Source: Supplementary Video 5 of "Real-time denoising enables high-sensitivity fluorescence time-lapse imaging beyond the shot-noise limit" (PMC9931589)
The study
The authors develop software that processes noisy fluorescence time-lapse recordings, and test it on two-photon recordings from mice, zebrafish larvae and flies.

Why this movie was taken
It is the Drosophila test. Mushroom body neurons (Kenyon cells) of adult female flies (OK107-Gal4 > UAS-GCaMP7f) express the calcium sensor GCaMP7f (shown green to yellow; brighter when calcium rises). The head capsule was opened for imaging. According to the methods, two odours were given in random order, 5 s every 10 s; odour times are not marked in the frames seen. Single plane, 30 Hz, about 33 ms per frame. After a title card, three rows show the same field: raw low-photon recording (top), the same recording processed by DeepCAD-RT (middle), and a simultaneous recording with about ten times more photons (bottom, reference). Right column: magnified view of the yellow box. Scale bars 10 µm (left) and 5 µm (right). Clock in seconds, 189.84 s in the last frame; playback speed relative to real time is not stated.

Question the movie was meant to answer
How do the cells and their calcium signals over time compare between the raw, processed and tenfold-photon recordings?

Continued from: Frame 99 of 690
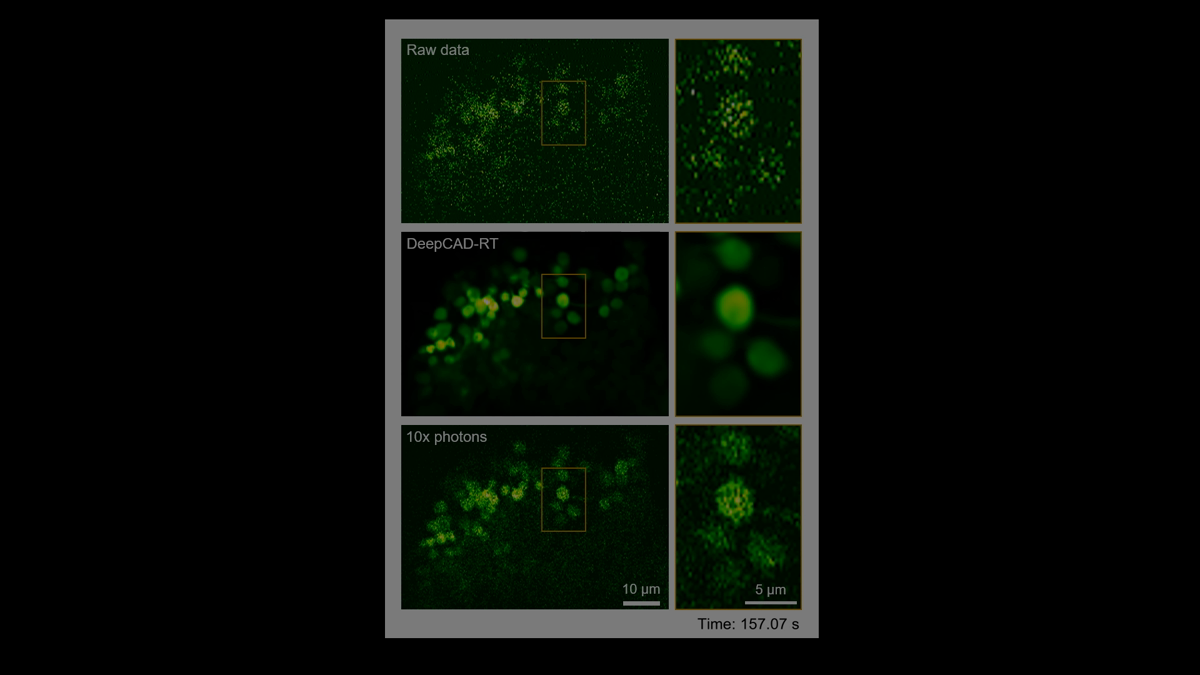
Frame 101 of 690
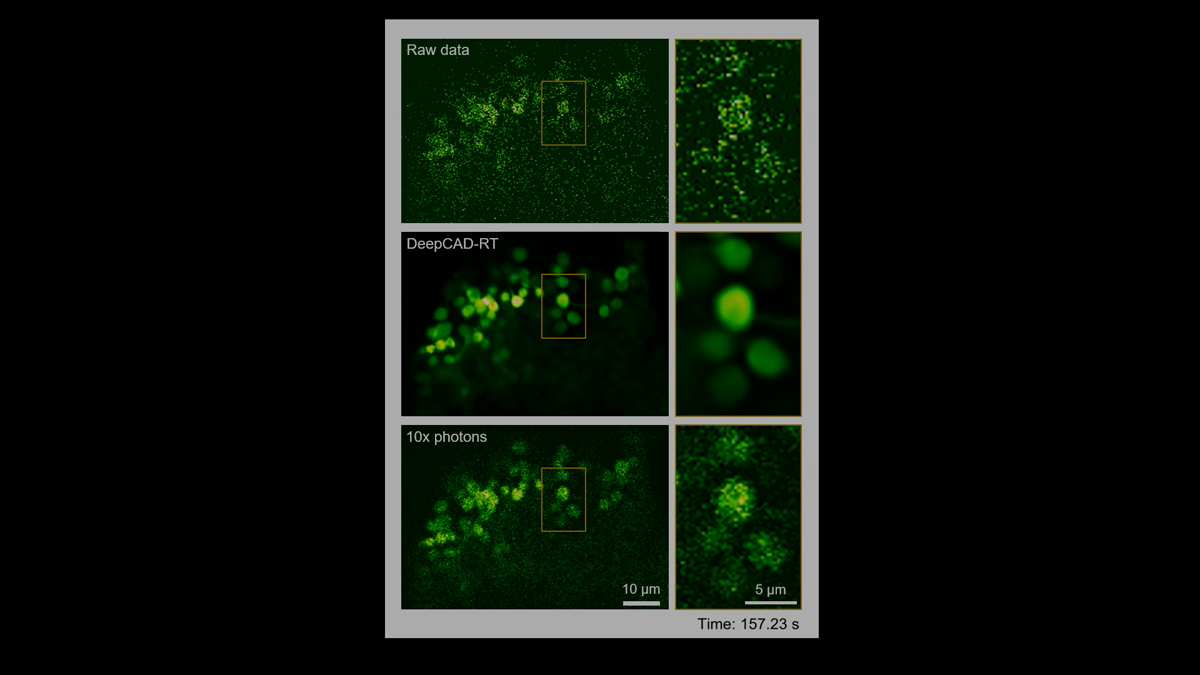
The Kenyon cells remain in the same calcium state at 157.23 s, half a second after they appeared: bright and dim somata keep their ranking in the processed view and the tenfold-photon reference, and the shared brightening is still the fade-in. No cell visibly begins or ends a response, so this stretch fits either quiet cells with unequal sensor content or calcium held steady.

The raw recording shows why dim cells are at risk. The upper soma in the box loses more than a quarter of its raw signal in 0.16 s, while the reference and DeepCAD-RT hold it almost unchanged, so its calcium probably did not fall; too few photons arrived in this frame. The lower-left soma loses no photons but is so dim that its scattered speckle hardly stands out from the background, and the reference shows it only faintly. The reference also has a faint patch where DeepCAD-RT draws the lowest soma, the first hint that this cell is real, though one noisy frame cannot settle it.

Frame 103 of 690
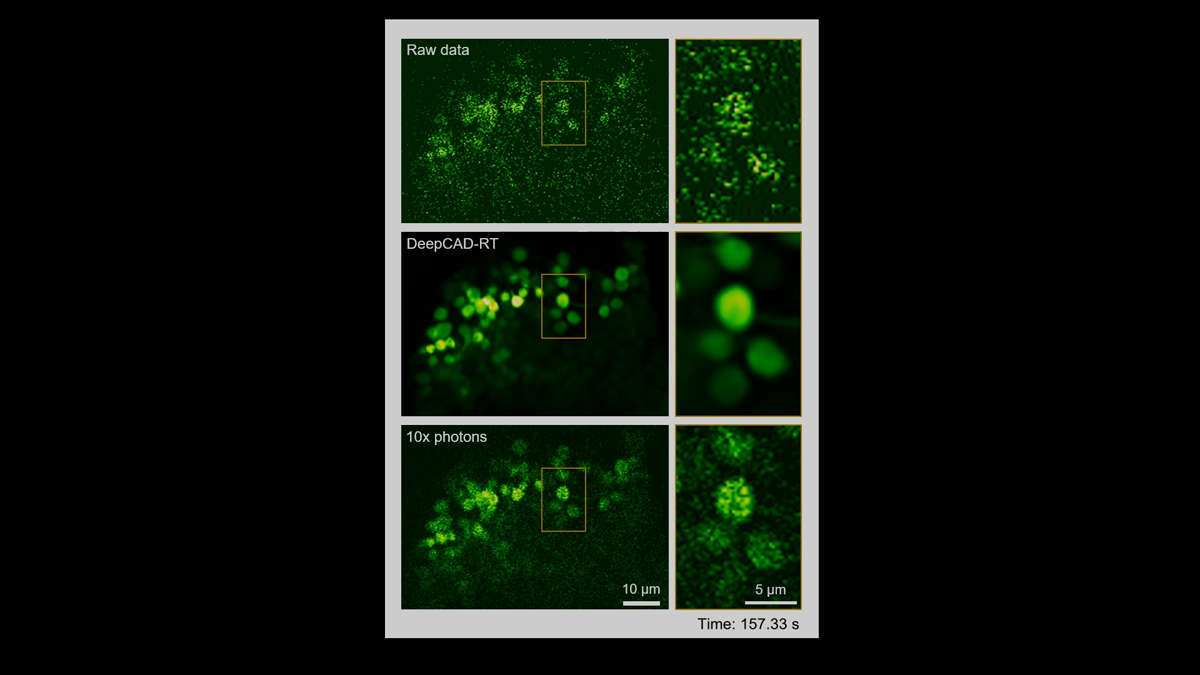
The Kenyon cells show no calcium event between 157.23 and 157.33 s: bright and dim somata keep their ranking in the processed view and the tenfold-photon reference, and everything brightens together with the fade-in. After 0.6 s without a visible onset or decay, the bright cells more likely differ from their neighbours in sensor content, focus or sustained calcium than in a brief transient.

The lower-right cell in the box tests this. Its raw speckle becomes denser and brighter, which alone could pass for the start of a response, but neither the reference nor DeepCAD-RT shows a matching rise relative to its neighbours, so chance photon arrival is the likelier cause. The lower-left cell keeps about the same raw signal, now gathered into a more compact cluster, and has a clearer patch in the reference, supporting the view that a steady, dim cell lies there. The lowest cell is less distinct in the reference than before, so it stays unconfirmed.

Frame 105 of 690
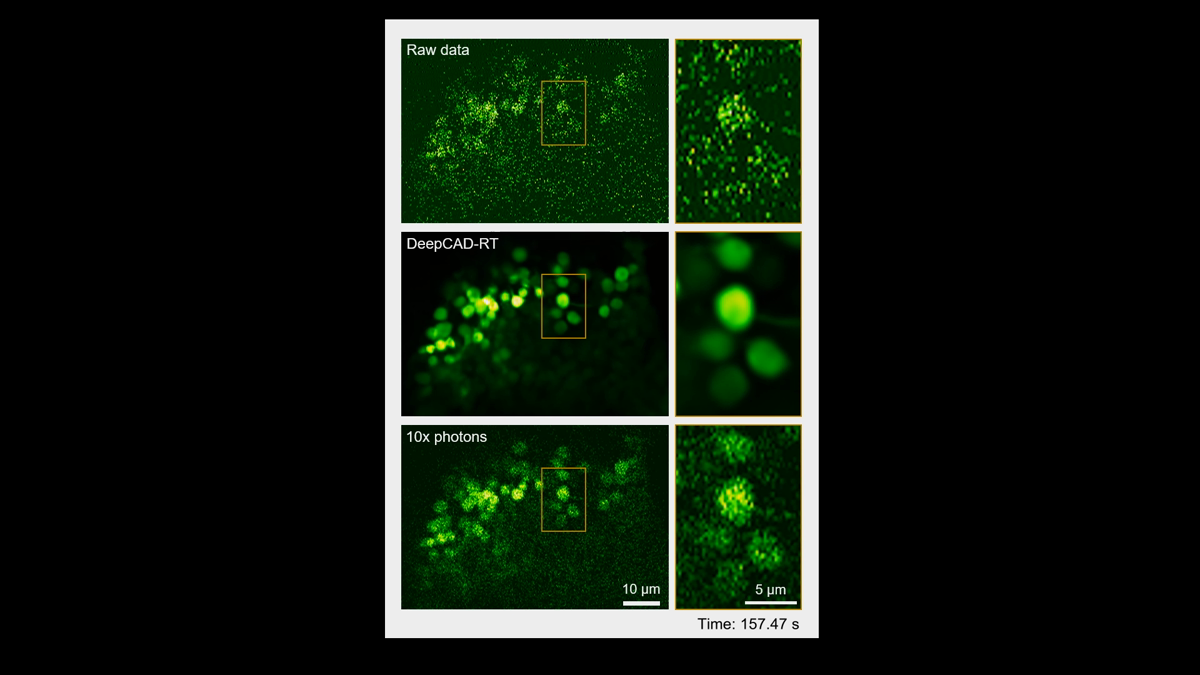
The Kenyon cells still show no calcium event at 157.47 s: the bright and dim somata keep their ranking in the processed view and the tenfold-photon reference, and the small shared brightening is the fade-in nearing its end.

The lower-right cell in the box now completes its test. Its raw speckle, dense 0.14 s ago, has scattered until the soma is hard to pick out, yet the reference still shows it clearly and DeepCAD-RT holds it steady. GCaMP7f in a soma would be unlikely to rise and vanish that fast, so the earlier burst was almost certainly chance photon arrival. A faint patch returns in the reference where DeepCAD-RT draws the lowest cell; this recurrence makes a real, sensor-poor or slightly out-of-focus cell more likely.

The lower-right soma tapers on one side in the processed view, possibly where its primary neurite leaves, but the reference is too grainy to confirm this.

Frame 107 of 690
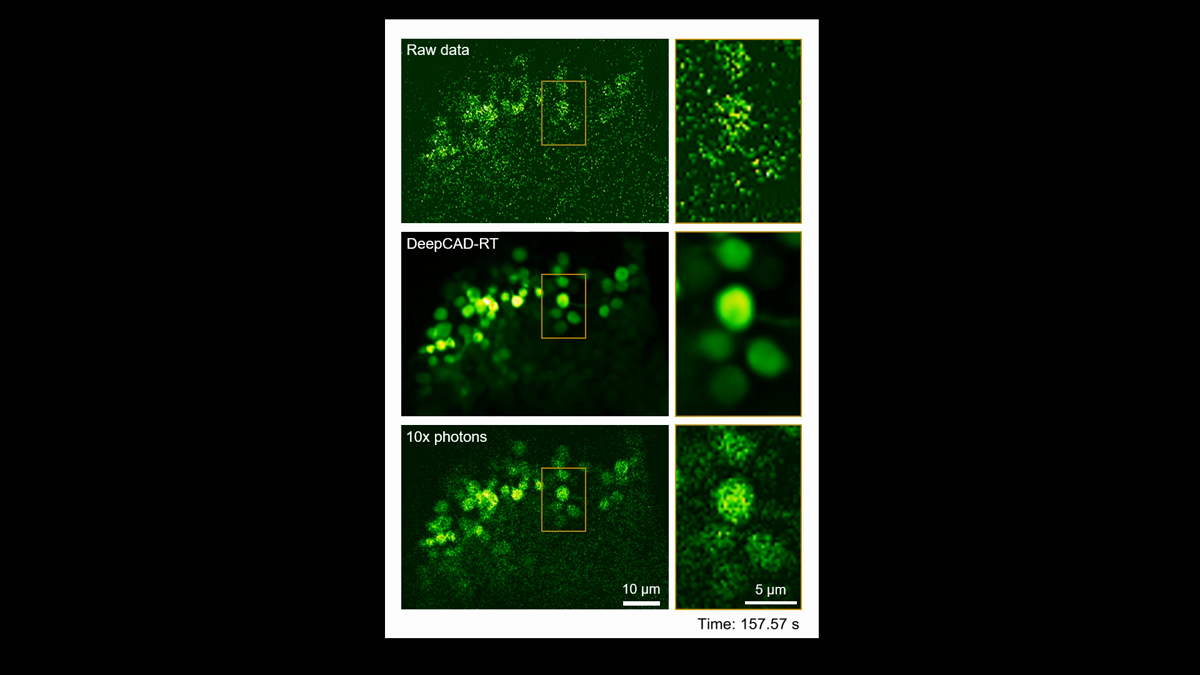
The Kenyon cells show no calcium event up to 157.57 s: bright and dim somata keep their ranking in both the processed view and the tenfold-photon reference. The fade-in now looks complete, so from here a brightness change in the field can be read as a change in the cells, their focus or photon noise. The 0.84 s seen so far serves as a baseline, though not necessarily a resting one, because an odour may already be on.

In the box, the upper soma, which was sparse in the raw recording 0.1 s ago, now gathers speckle, while DeepCAD-RT holds it steady and the reference shows no matching rise, so photon arrival rather than calcium probably changed. The lowest cell again has a faint patch in the reference, which makes it a likely real cell. The thread beside the central soma still has no clear counterpart there, so its identity as a neurite remains open.

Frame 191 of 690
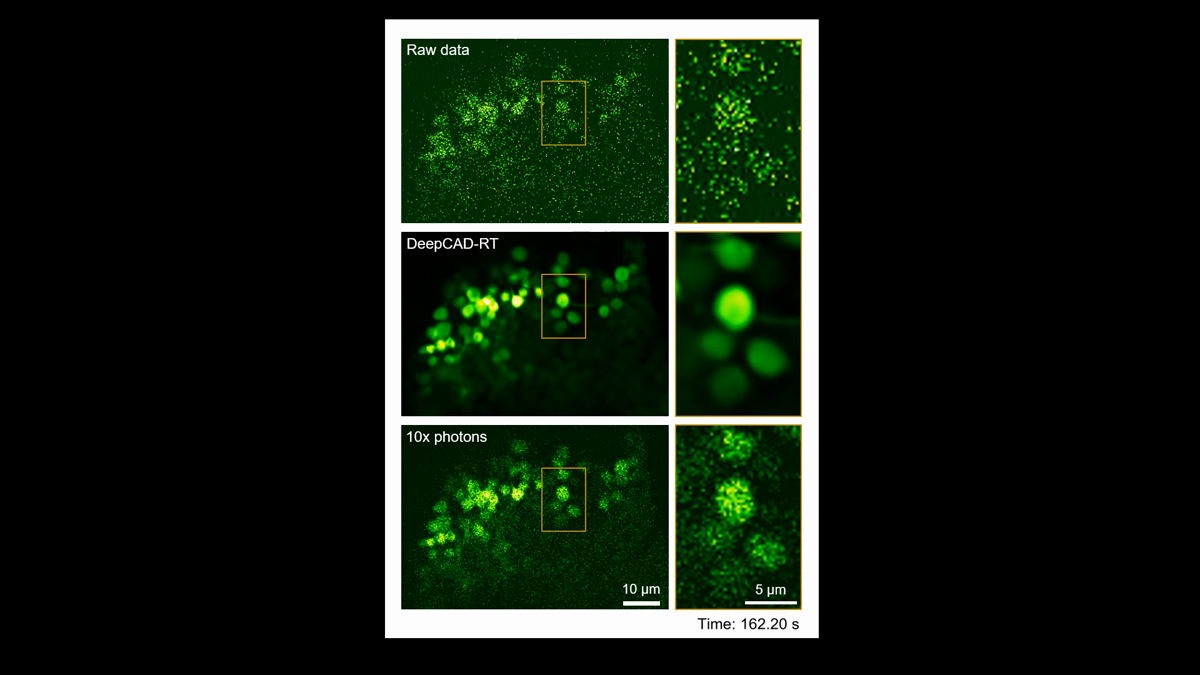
The Kenyon cells hold a stable calcium pattern from 157.57 to 162.20 s, apart from one brief, shared disturbance: around 159.4 s, for roughly 0.8 s, several somata on the outer side of the arc brighten while several on the inner side dim, in the processed view and the tenfold-photon reference alike, and then all recover. Opposite changes grouped by position suggest that the brain tilted or shifted slightly through the focal plane, rather than that all these cells changed calcium together. Positions within the plane hardly move.

After 5.5 s in view, a brief decaying transient no longer explains the bright cells, since GCaMP7f would have faded; more sensor, better focus or a steady high baseline is likelier. If each 5 s odour begins every 10 s, a window this long must include an onset or offset. No single soma follows one on its own, which fits sparse coding if the responders lie outside this plane, though a weak response could have been missed.

The thread beside the central soma keeps its place. No single reference frame shows it convincingly, but averaged over this interval the reference has the same thin line running up to the soma, so it is a real process, probably that cell's neurite. The same average shows both dim lower somata.

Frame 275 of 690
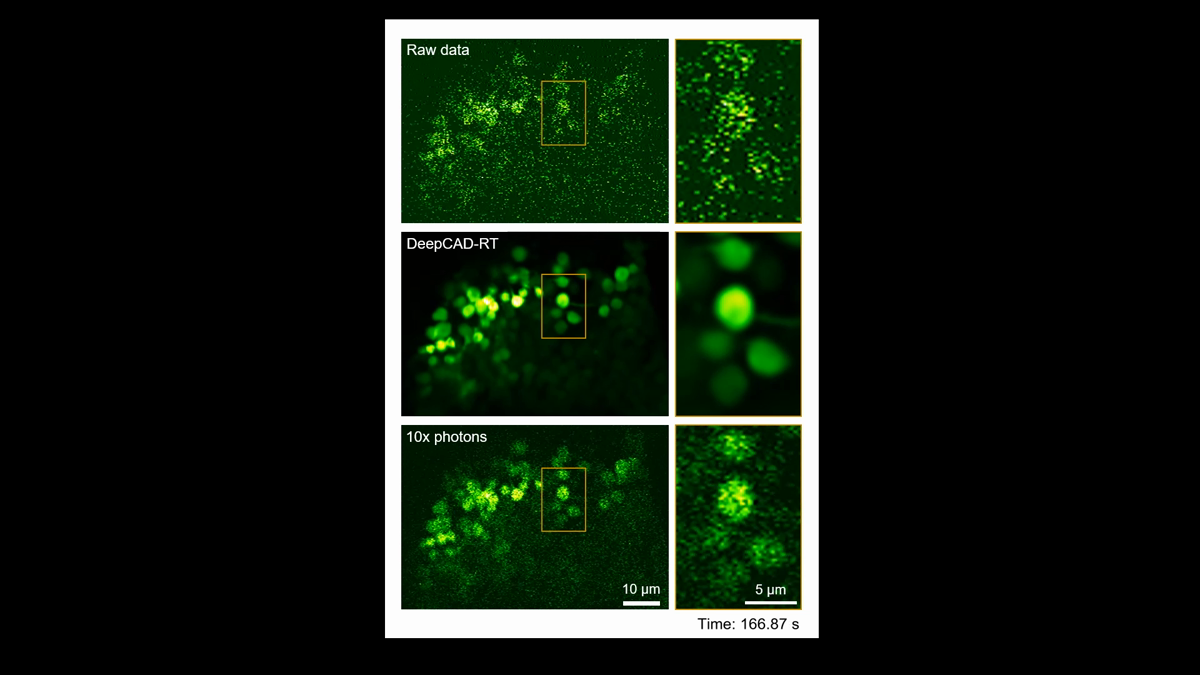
One Kenyon cell territory now departs from the stable pattern. On the inner, probably calyx-facing side of the left-hand group, a compact body about 2.4 µm across, until now barely above the background, starts to brighten at about 165 s and is still rising at 166.87 s. The processed view and the tenfold-photon reference show the rise in the same place, and even the raw recording does when averaged over time. Its surroundings do not brighten with it, so a calcium rise in that one soma or process is more likely than movement or photon noise. A climb lasting seconds is slow for GCaMP7f, so calcium itself is probably building up gradually. Whether odour drives it cannot be told, because odour times are not marked.

The other somata keep their ranking and places from 162.20 s. They have now been in view for 10.1 s, so if odours follow the stated 10 s cycle, cells that stay bright throughout are not simply following odour pulses; more sensor, better focus or a high steady baseline remains likelier.

The thread beside the central soma is as bright as before when the reference is averaged, which fits a steadily labelled neurite without a calcium event.

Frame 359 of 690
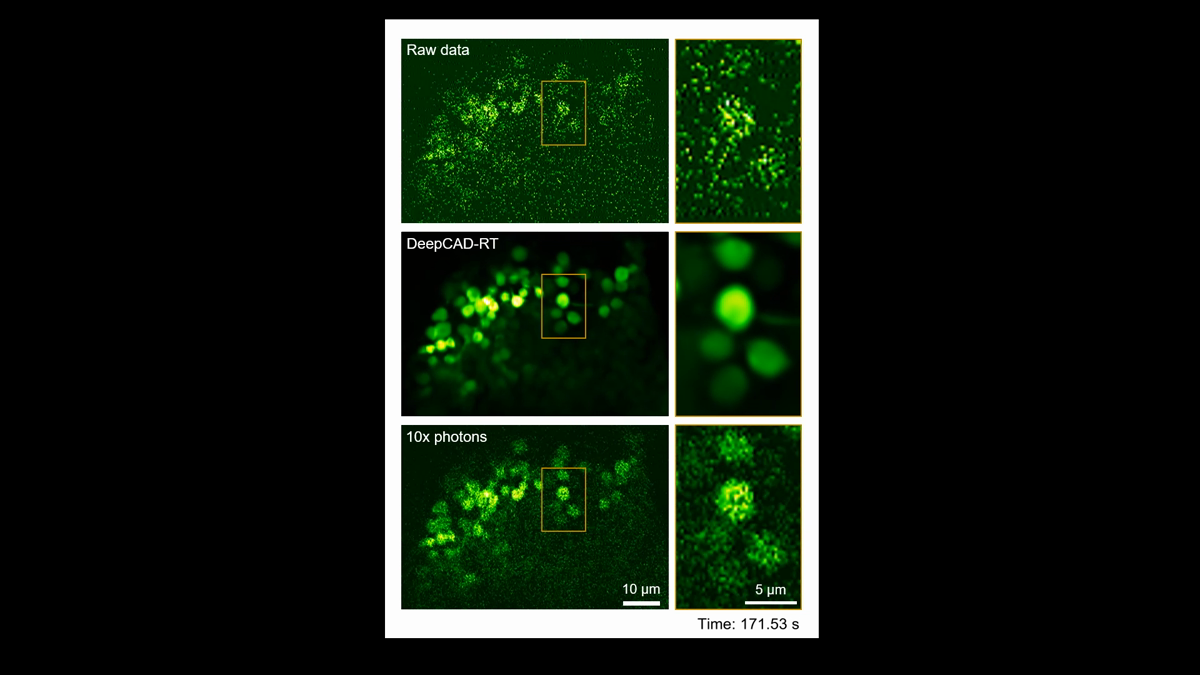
Two Kenyon cell bodies turn on in this interval and stay on. The body on the inner side of the left-hand group finishes its climb by about 168.2 s, roughly 3 s after it began, several-fold brighter above its background than at first. Then a second body, on the outer side of the arc between the brightest cluster and the box, goes from almost invisible at about 169.8 s to clearly visible by about 171.3 s. Its rise is half complete at 170.6 s in the raw, processed and reference recordings alike, when each is averaged over the cell.

Neighbours a few micrometres away hold steady during this second rise and nothing shifts, so a calcium increase in one neuron fits far better than focus drift or noise. The two rises are almost 4 s apart, so they do not share an onset. They could be odour responses, spontaneous firing or a cell losing calcium control; their isolation among quiet neighbours fits sparse activity.

The bright somata keep their ranking and places, and the thread beside the central soma is steady in the averaged reference. A short trail of raw speckles from that soma toward its lower-left neighbour has no counterpart in the other views, so it is probably chance photons.

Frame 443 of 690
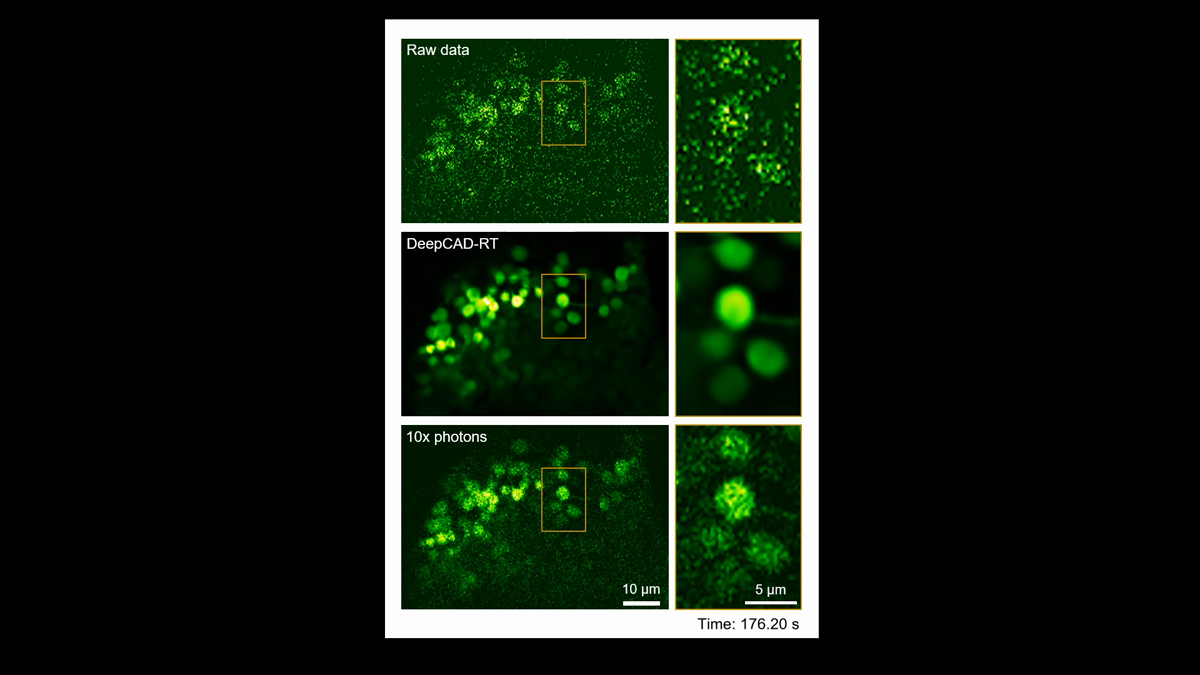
Both Kenyon cell bodies that turned on remain bright from 171.53 to 176.20 s. GCaMP7f loses half its signal in roughly 0.3 s once calcium falls in other fly neurons (PMC10060165), so calcium must still be raised in these cells, seconds after their rise. In other work, some Kenyon cell somata keep calcium up for more than 20 s after an odour (PMC5960692), so a prolonged response is possible; steady firing or an unhealthy cell would look similar.

Brief, shared disturbances return at about 173.0 s, weakly, and at 175.3 s, more strongly, the latter for about 0.7 s. As before, outer somata brighten while inner ones dim, and then all recover. The outer of the two new bodies brightens and the inner one dims in step, so these short changes ride on their sustained calcium and probably reflect movement through the focal plane.

The remaining somata keep their ranking after 19.5 s in view, and the field shows no progressive dimming, so bleaching is not hiding responses. The raw speckle trail below the central soma did not persist, supporting chance photons. The thread beside that soma stays constant in the averaged reference.

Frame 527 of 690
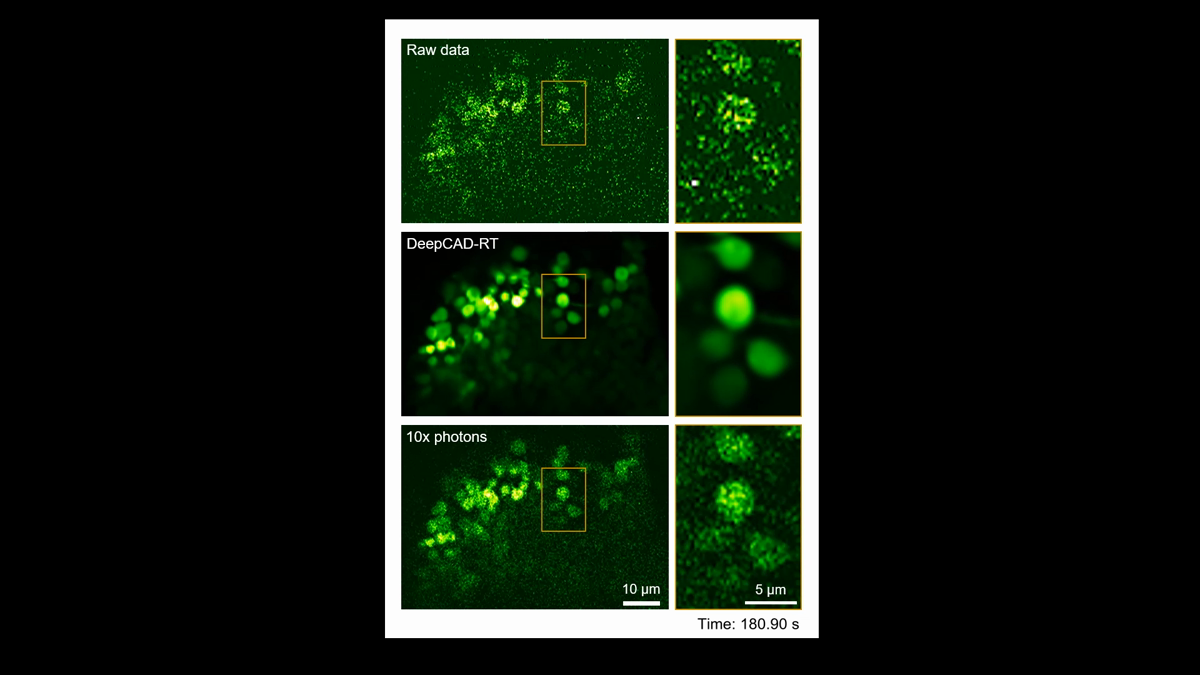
The two Kenyon cell bodies that turned on hold their raised calcium from 176.20 to 180.90 s, about 10 s and more after their rises, while nearly all other somata keep their ranking. They have now been in view for 24.2 s, over two nominal odour cycles, and neither new body has fallen back between pulses, so the change behaves more like a lasting switch of state than a brief response to one odour.

The central soma in the box dims by about a tenth at the very end of the interval, in both the processed view and the reference. It does not dim alone: the lower-right soma and several inner somata dim with it, while several outer ones brighten by about a fifth to a quarter. That is the same pattern as the earlier brief disturbances, so movement through the focal plane is a likelier cause than a calcium fall in this one cell.

The isolated bright spot beside the dim cells in the raw recording has no counterpart in the other views, so it is more likely a detection spike than local calcium.

